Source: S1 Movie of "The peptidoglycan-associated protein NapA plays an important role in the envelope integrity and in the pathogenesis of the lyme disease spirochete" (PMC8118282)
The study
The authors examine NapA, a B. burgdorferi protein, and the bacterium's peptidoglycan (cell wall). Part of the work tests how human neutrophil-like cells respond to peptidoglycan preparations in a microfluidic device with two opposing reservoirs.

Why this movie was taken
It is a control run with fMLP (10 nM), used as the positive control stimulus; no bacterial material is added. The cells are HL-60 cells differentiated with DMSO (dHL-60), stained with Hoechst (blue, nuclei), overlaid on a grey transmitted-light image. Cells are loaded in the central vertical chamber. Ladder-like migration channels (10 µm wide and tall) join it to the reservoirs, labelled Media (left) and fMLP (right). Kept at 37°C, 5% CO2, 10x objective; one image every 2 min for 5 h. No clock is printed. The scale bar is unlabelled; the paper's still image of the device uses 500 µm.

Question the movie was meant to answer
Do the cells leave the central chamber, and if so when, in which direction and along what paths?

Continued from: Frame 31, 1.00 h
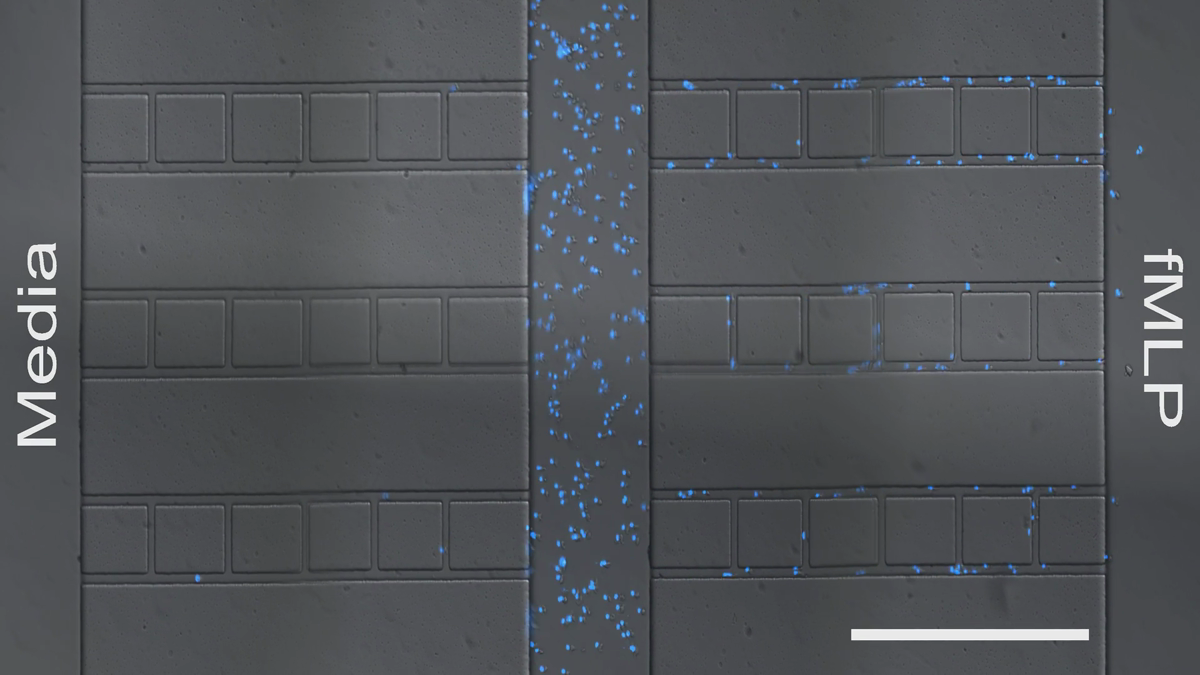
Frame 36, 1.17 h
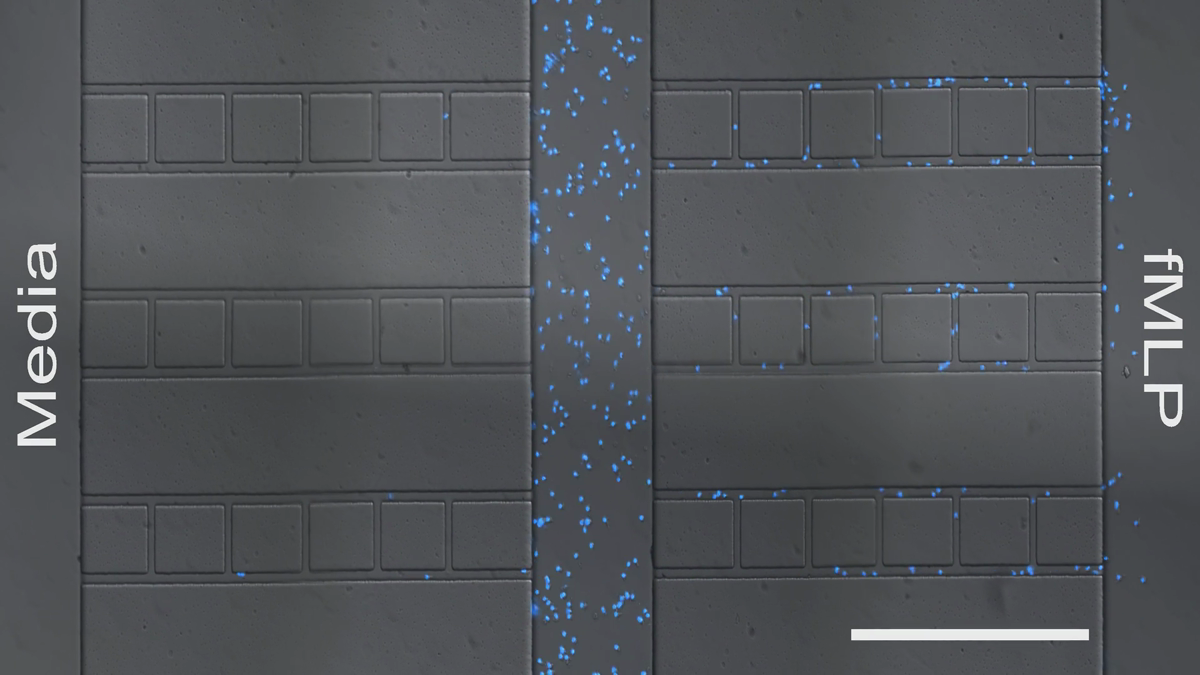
The dHL-60s are now accumulating in the fMLP reservoir, as followers complete the climb faster than earlier arrivals disperse. Nuclei at or beyond the openings rise from about seven to twenty or more, most densely outside the top ladder. Many remain within roughly 100 µm of the wall (500 µm bar), consistent with a weakened directional cue, perhaps with adhesion or local neutrophil signals. One apparent nucleus moves off at about 50 µm/min, probably carried loosely.

Upstream, cells still enter, but patchily: the bottom ladder's lower rail and the top ladder's upper rail have emptied near the chamber, while the middle ladder gains new cells. A file also fills its fourth rung. Many chamber cells remain, perhaps less responsive or simply far from a mouth.

On the media side, the halted runner reverses, covering about 75 µm toward the chamber in 4 min before stalling again. Its former partner backs down to the lower rail. These reversals support the idea that polarity there lacks a sustaining cue.

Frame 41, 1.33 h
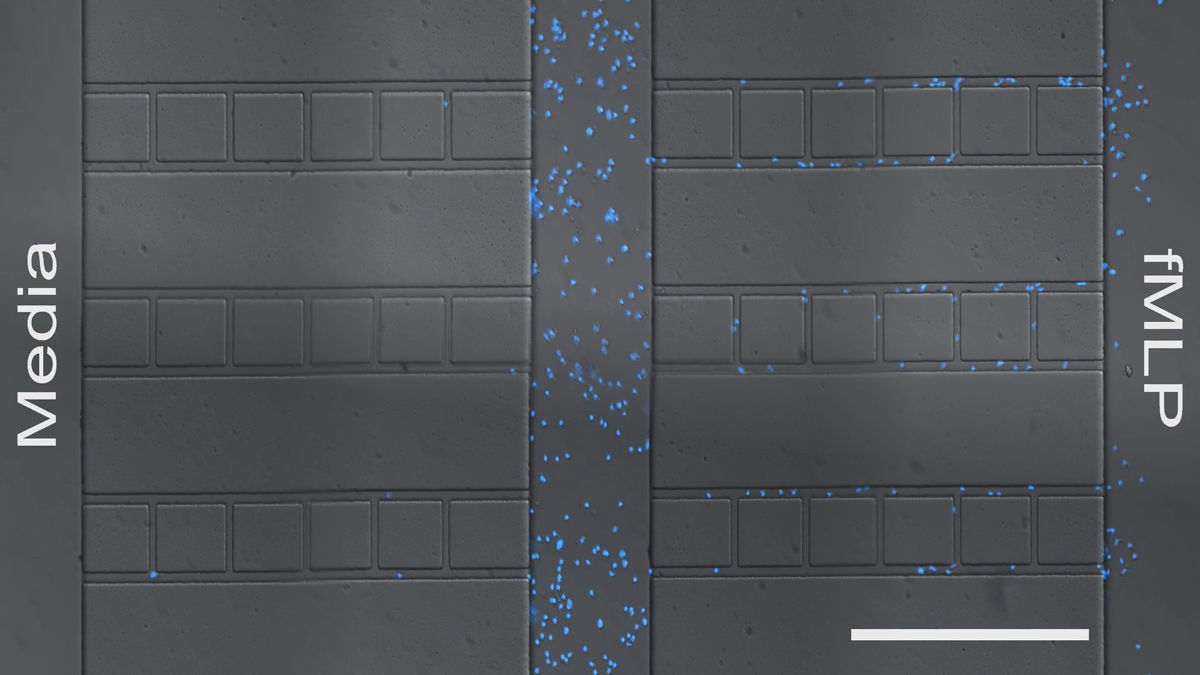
The dHL-60s are draining through the ladders into the fMLP reservoir, while fewer replacements enter, especially in the bottom ladder. Nuclei at or beyond the openings rise from roughly 25 to over 40, and a distinct second cluster forms outside the bottom ladder as its lower rail thins. The top ladder stays well filled, with newcomers entering its lower mouth. Most reservoir cells still lie within about 100 µm of the wall (500 µm bar), as expected if the gradient flattens there.

Detours continue: middle-ladder cells enter the first rung, and at least one emerges onto the lower rail. The chamber remains populated, but a sparse zone opens between the middle and bottom ladders; crawling or local drift could explain it.

On the media side, the runner has reversed yet again, advancing about 180 µm away from fMLP at 18 µm/min to the farthest rung. Its return was therefore temporary, fitting self-sustained but unstable polarity. A newcomer in the middle ladder barely enters, and the chamber-wall clump persists.

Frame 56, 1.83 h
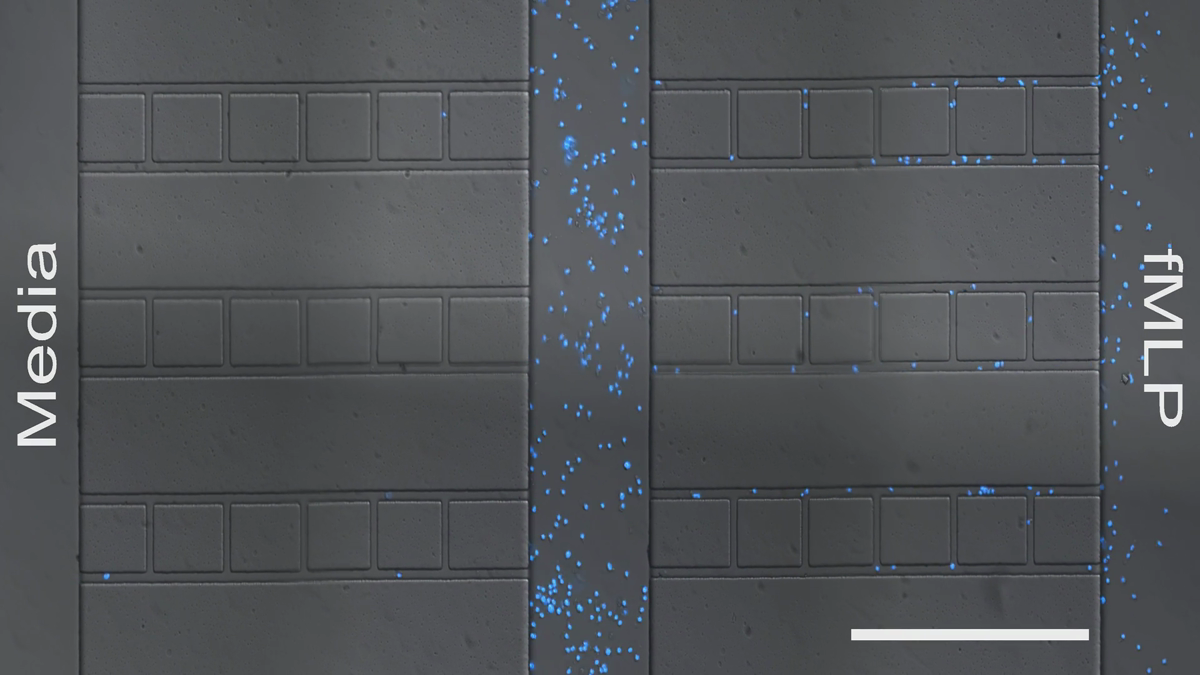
The dHL-60s still travel toward fMLP, but recruitment from the chamber is falling as the ladders empty into the reservoir. Nuclei at or beyond the openings rise to roughly 75-80 while those inside the ladders fall from about 80 to 55, so the visible total beyond the chamber's fMLP wall grows by only about 13 in 30 min. The dense clusters outside the top and bottom ladders loosen and spread along the wall, as expected if cells there remain motile without a strong directional cue. The top ladder's first segments are almost bare, its cells concentrated farther along, while a few newcomers enter the middle ladder.

Many cells remain in the chamber, where they regroup between the top and middle ladders, and the media-wall clump moves inward. Homotypic adhesion or local signals could gather them, but drift is possible. The slowdown may reflect depletion of responsive cells or receptor desensitization. A flatter gradient is less expected, since modelling of a chip of this design predicted one that stays stable for hours (PMC6422936), though none was imaged here.

The media-side runner reaches that reservoir's opening by about 1.53 h, then turns back without entering; other media-side cells barely move, and the middle-ladder newcomer is gone, probably back in the chamber.

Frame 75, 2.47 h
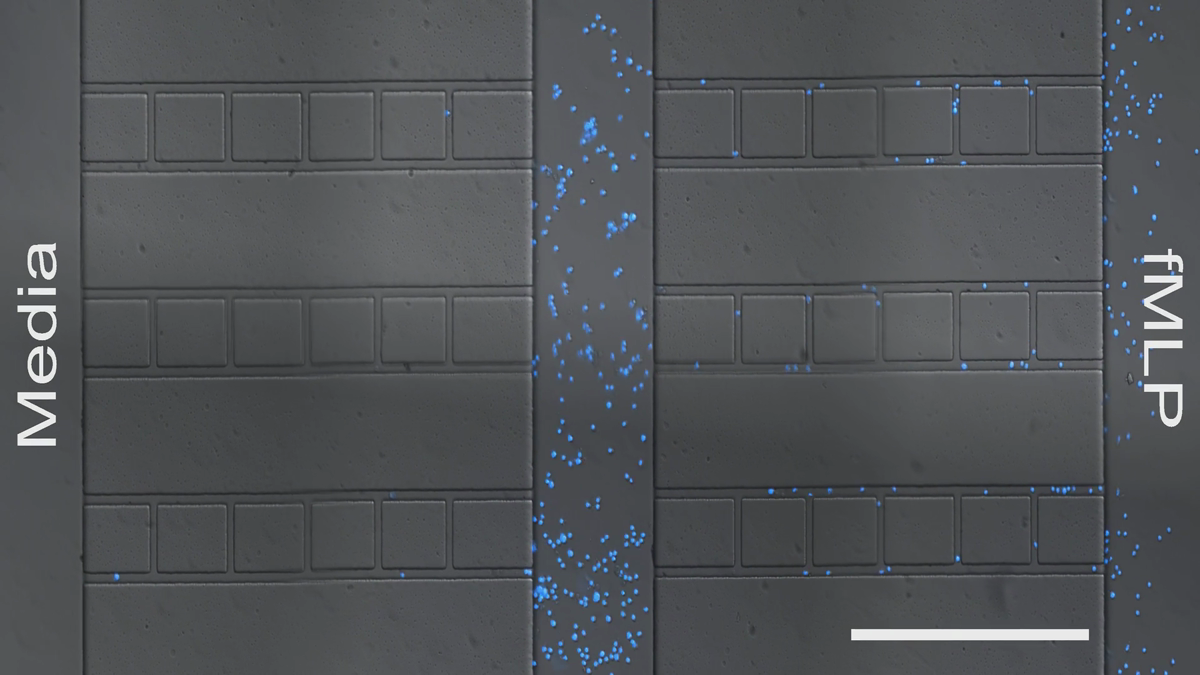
The dHL-60s' advance toward fMLP is becoming uneven: some cells still migrate fast, but many stall inside the ladders. The top ladder keeps about two-thirds of its former number, while the middle and bottom ladders hold as many as before or more. In the middle ladder, one cell in the first rung stays put and several arrivals gather near the second rung by about 2.2 h and then stop, while rung-crossers average about 7 µm/min (500 µm bar). Yet new recruits enter the bottom ladder's lower rail at 20-24 µm/min. One turns partway up the second rung and backs out, one runs on to a stationary cell at the third rung, and two halt near the second. Motility and a usable cue therefore persist at least locally. Receptor desensitization, crowding or a weakened gradient could explain the stalls, although a stable gradient was predicted for this chip design (PMC6422936).

Nuclei in view in the fMLP reservoir rise further, to about 90. Chamber cells thin at the upper end and form compact clumps, while the lower end fills. Tracked chamber cells share a slow net movement of about 1 µm/min along its length, so drift, perhaps bringing cells in from beyond the view, probably contributes.

On the media side, even the former runner is nearly still, so reduced movement is not confined to cells exposed to the expected gradient.

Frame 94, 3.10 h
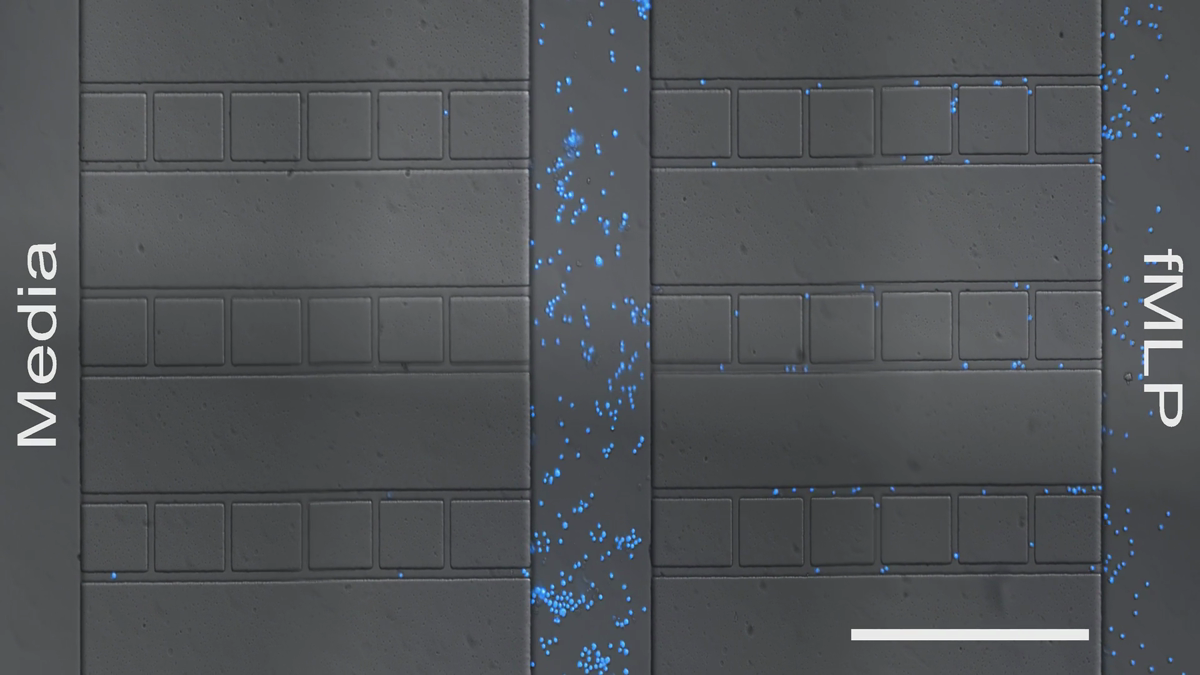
The dHL-60s' directed migration has nearly stopped, and fMLP no longer visibly recruits cells from the chamber. Over 38 min about four in five tracked ladder nuclei hold their places, including the group near the middle ladder's second rung. Their motors have not all failed, however. One of the two recent bottom-ladder recruits leaves its companion, turns into the second rung and climbs it at about 17 µm/min for 8 min (500 µm bar), then stops among the cells on the upper rail. Elsewhere cells only creep: middle-ladder cells gain about 45-60 µm toward fMLP, some in the bottom ladder's upper-rail file edge forward about 40 µm, and one top-ladder cell slips about 50 µm back toward the chamber.

Receptor desensitization or a weakened gradient could explain the loss of directed travel, but media-side cells are also still. In the study's media-only and LTB4 runs, ladder cells likewise become nearly still between about 2 and 2.7 h. A shared cause, such as ageing or stress from Hoechst and repeated illumination, is therefore likely to contribute.

Chamber cells instead regroup, packing most tightly near the media-side wall by the bottom ladder. Integrin-mediated homotypic adhesion, known in activated neutrophils, may hold them together, though drift could gather them. The reservoir population changes little.

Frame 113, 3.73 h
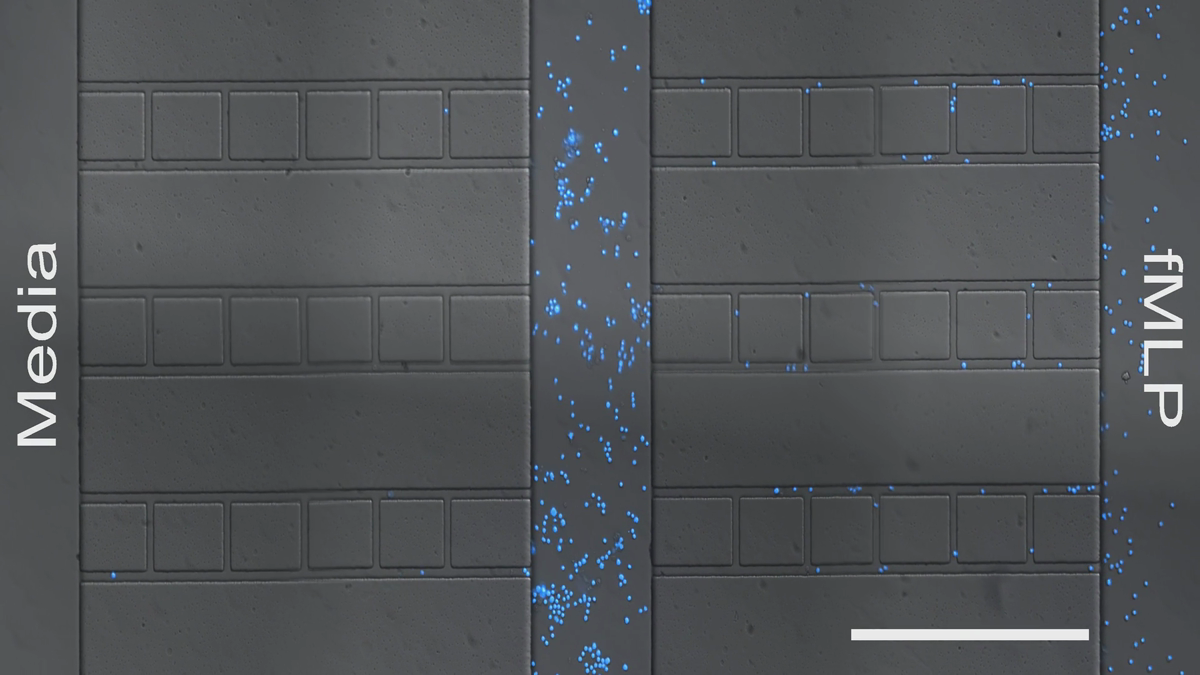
The dHL-60s are still close to arrest in the ladders, but a few continue to creep. The slow middle-ladder cell keeps its earlier pace, about 1.5 µm/min (500 µm bar), and passes the foot of the first rung without turning, while the group ahead of it stays put. Two cells on that ladder's upper rail gain roughly 40 µm toward fMLP. Their still neighbours argue against bulk flow, so residual motility is more likely. A media-side cell also creeps about 45 µm toward the chamber. That fits a weak remaining bias, but so few cells could share a direction by chance.

Chamber cells change more. A tight group by the fMLP-side wall, near the bottom ladder, disperses within about 20 min, while the clump by the opposite wall loosens and packs again. Adhesion is therefore probably weak and reversible. Even so, the typical net movement of chamber cells has slowed, from about 1.7 to 1.1 µm/min, and part of it is shared drift along the chamber. The decline thus extends beyond the ladders, which favours a loss of motility in general over loss of the fMLP cue alone. No clear new entry into the ladders follows.

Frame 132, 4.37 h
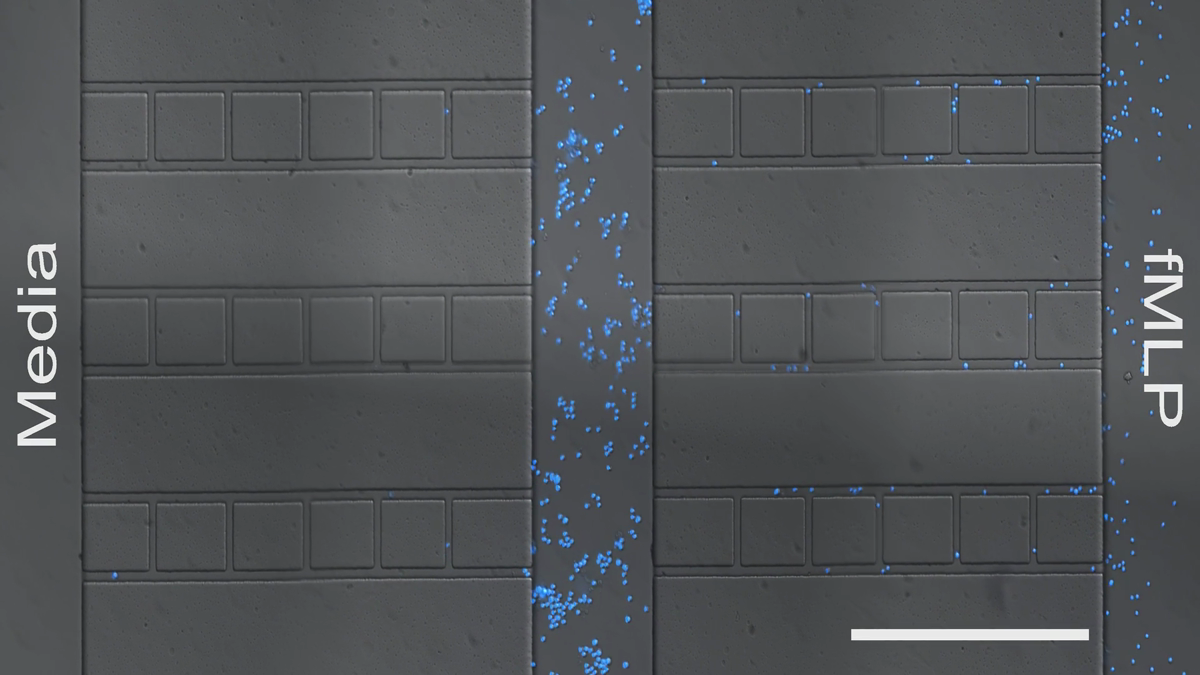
The dHL-60s remain almost arrested in the ladders, but the few on the fMLP side that still creep all move toward fMLP. The slow middle-ladder cell gains about 50 µm (500 µm bar) at 1.3 µm/min, closing on the still group near the second rung, and two upper-rail cells gain about 30 µm. The recruit resting just past the bottom ladder's second rung has also begun to edge along the lower rail toward fMLP after more than an hour without net travel. A weak directional bias may therefore survive, though four cells are few and the cells ahead leave room mainly in that direction.

The creeping media-side cell reaches the rung nearest the chamber, then turns into it and climbs at a little over 2 µm/min. That path runs across the expected axis and shows that some cells can still repolarize and crawl.

In the chamber, a loose ring near the bottom ladder breaks up while cells pack against the media-side wall just above it, but typical net movement falls to about 0.4 µm/min. None clearly enters a ladder, and the reservoir population barely changes. Slowing in the chamber as well as the ladders fits declining motility, whereas the surviving creep toward fMLP argues against complete loss of the cue.

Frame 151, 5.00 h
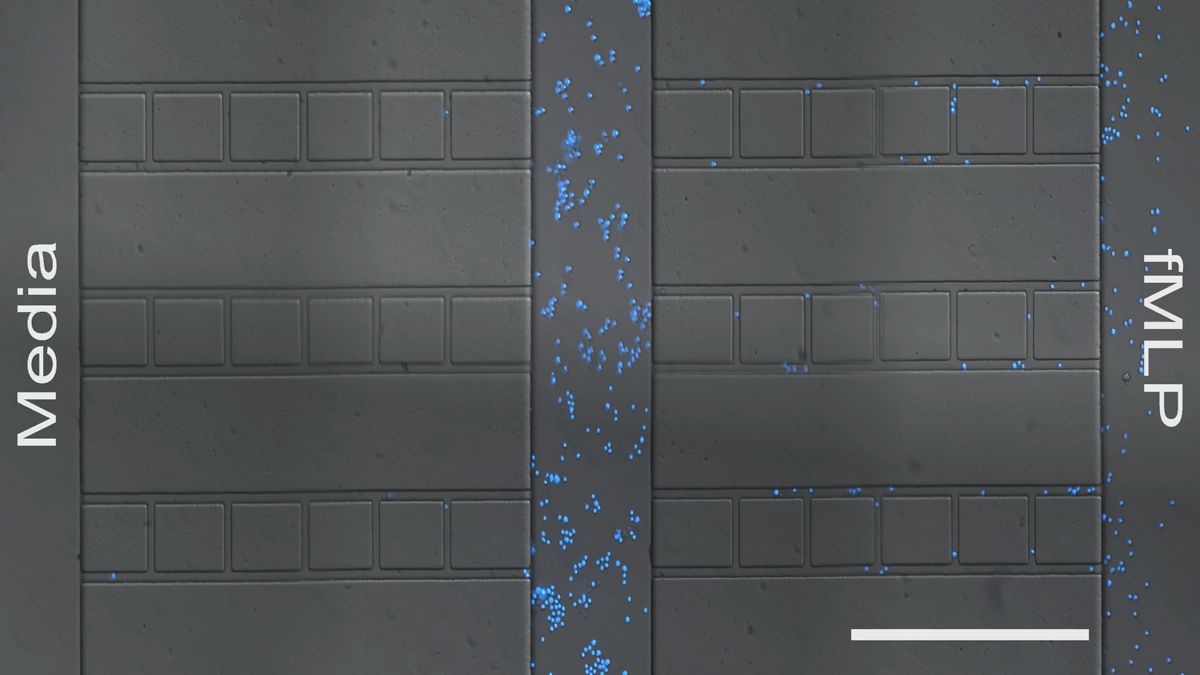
The dHL-60s end the run with their response to fMLP nearly spent, although a few still crawl. Over 38 min more than nine in ten tracked ladder nuclei keep their places. The slow middle-ladder cell gains only about 25 µm (500 µm bar) and packs against the still group near the second rung. The bottom-ladder recruit that had just restarted travels about 90 µm toward fMLP, near 2.4 µm/min, almost to the pair at the third rung, and one upper-rail cell in the middle ladder gains about 40 µm. The media-side rung cell climbs about 80 µm, near 2 µm/min, almost to the upper rail. Crawling therefore survives on both sides, at about a tenth of its early speed, and on the fMLP side it still runs toward the source.

Chamber cells reshuffle slightly, briefly linking into a chain before separating again. Several sit against the fMLP-side wall beside the middle ladder's mouth, yet none clearly enters. Distance from an opening therefore cannot alone explain why cells stay; declining motility, desensitized receptors or a weakened gradient could each contribute.

Overall, the control shows prompt, strongly biased but transient chemotaxis: departure within minutes, arrival by about 0.63 h, then fading recruitment. Many cells never left.

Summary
Neutrophil-like dHL-60s sense formyl peptides, probably through FPR1, and polarize actin-driven crawling toward higher ligand. The fMLP gradient was not imaged here, and Hoechst reports only nuclear position; in a chip of this design a linear gradient forms within 15 min and was modelled as stable for hours, about tenfold shallower in the rungs (PMC6422936). Within 0.07 h, cells advanced into the fMLP-side ladders, with leaders typically at 20-30 µm/min (taking the bar as 500 µm). At junctions they stayed on a rail or crossed a rung, then resumed travel toward fMLP, so detours did not erase their bias. The first cells reached the reservoir at about 0.63 h, and all three ladders delivered cells by 1.00 h, when nearly 100 nuclei occupied them. Arrivals accumulated near the reservoir wall, reaching roughly 75-80 in view by 1.83 h and about 90 by 2.47 h, while recruitment faded. By 2.47 h many ladder cells had stalled, and by 3.10 h most were nearly still. A few crept until 5.00 h, on the fMLP side mostly toward the source, while chamber cells regrouped ever more slowly. Declining motility, receptor desensitization and gradient loss could all contribute to the transience; the movie does not separate them.

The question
Yes, many cells leave, though many remain in the chamber at 5.00 h. Departure is under way by 0.07 h, overwhelmingly toward fMLP. At 0.37 h, dozens of nuclei occupy the fMLP-side ladders, against a few on the media side; at the end about 140 lie in the fMLP ladders or reservoir against about four in the media ladders. Cells use both rails and the rungs of all three ladders, some taking direct routes and others detouring (0.17-0.57 h). They reach the reservoir from about 0.63 h and accumulate there mainly between 1.00 and 1.83 h; entry has nearly ceased by 3.10 h. The movie answers timing, direction and path clearly. That fMLP is the cause is supported by the study's media-only run, where only about ten cells at a time occupy the ladders on either side and neither reservoir fills, although one run with fewer loaded cells is a limited comparison.

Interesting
First, ladder cells nearly stop on both sides by about 3 h. The study's media-only and LTB4 runs show the same arrest between about 2 and 2.7 h, so fMLP exposure is not required for it and a shared cause, such as ageing, Hoechst or repeated illumination, is likely. I am confident of the arrest and fairly confident that its cause is partly shared, but not which cause it is. Renew fMLP late with a fluorescent tracer, and compare runs with less illumination or no Hoechst.

Second, one media-side cell ran away from fMLP at 22-26 µm/min, halted, reversed and later ran again. Similar runs and reversals occur in the media-only run. This suggests self-sustained but unstable polarity, perhaps strengthened by confinement. I am fairly sure of the behaviour, less of its mechanism. Image actin or Rac reporters in media-only channels.

Third, many chamber cells never enter, including some beside a channel mouth, and they form changing clumps. They may be incompletely differentiated, desensitized or weakly adherent to one another. A slow shared movement along the chamber, and a chamber count that rises again after 1.83 h without visible return from the ladders, suggest that drift brings in others late. My confidence in any one cause is low. Measure CD11b and FPR1 on stayers and migrants, block β2 integrins, and use beads to detect flow.

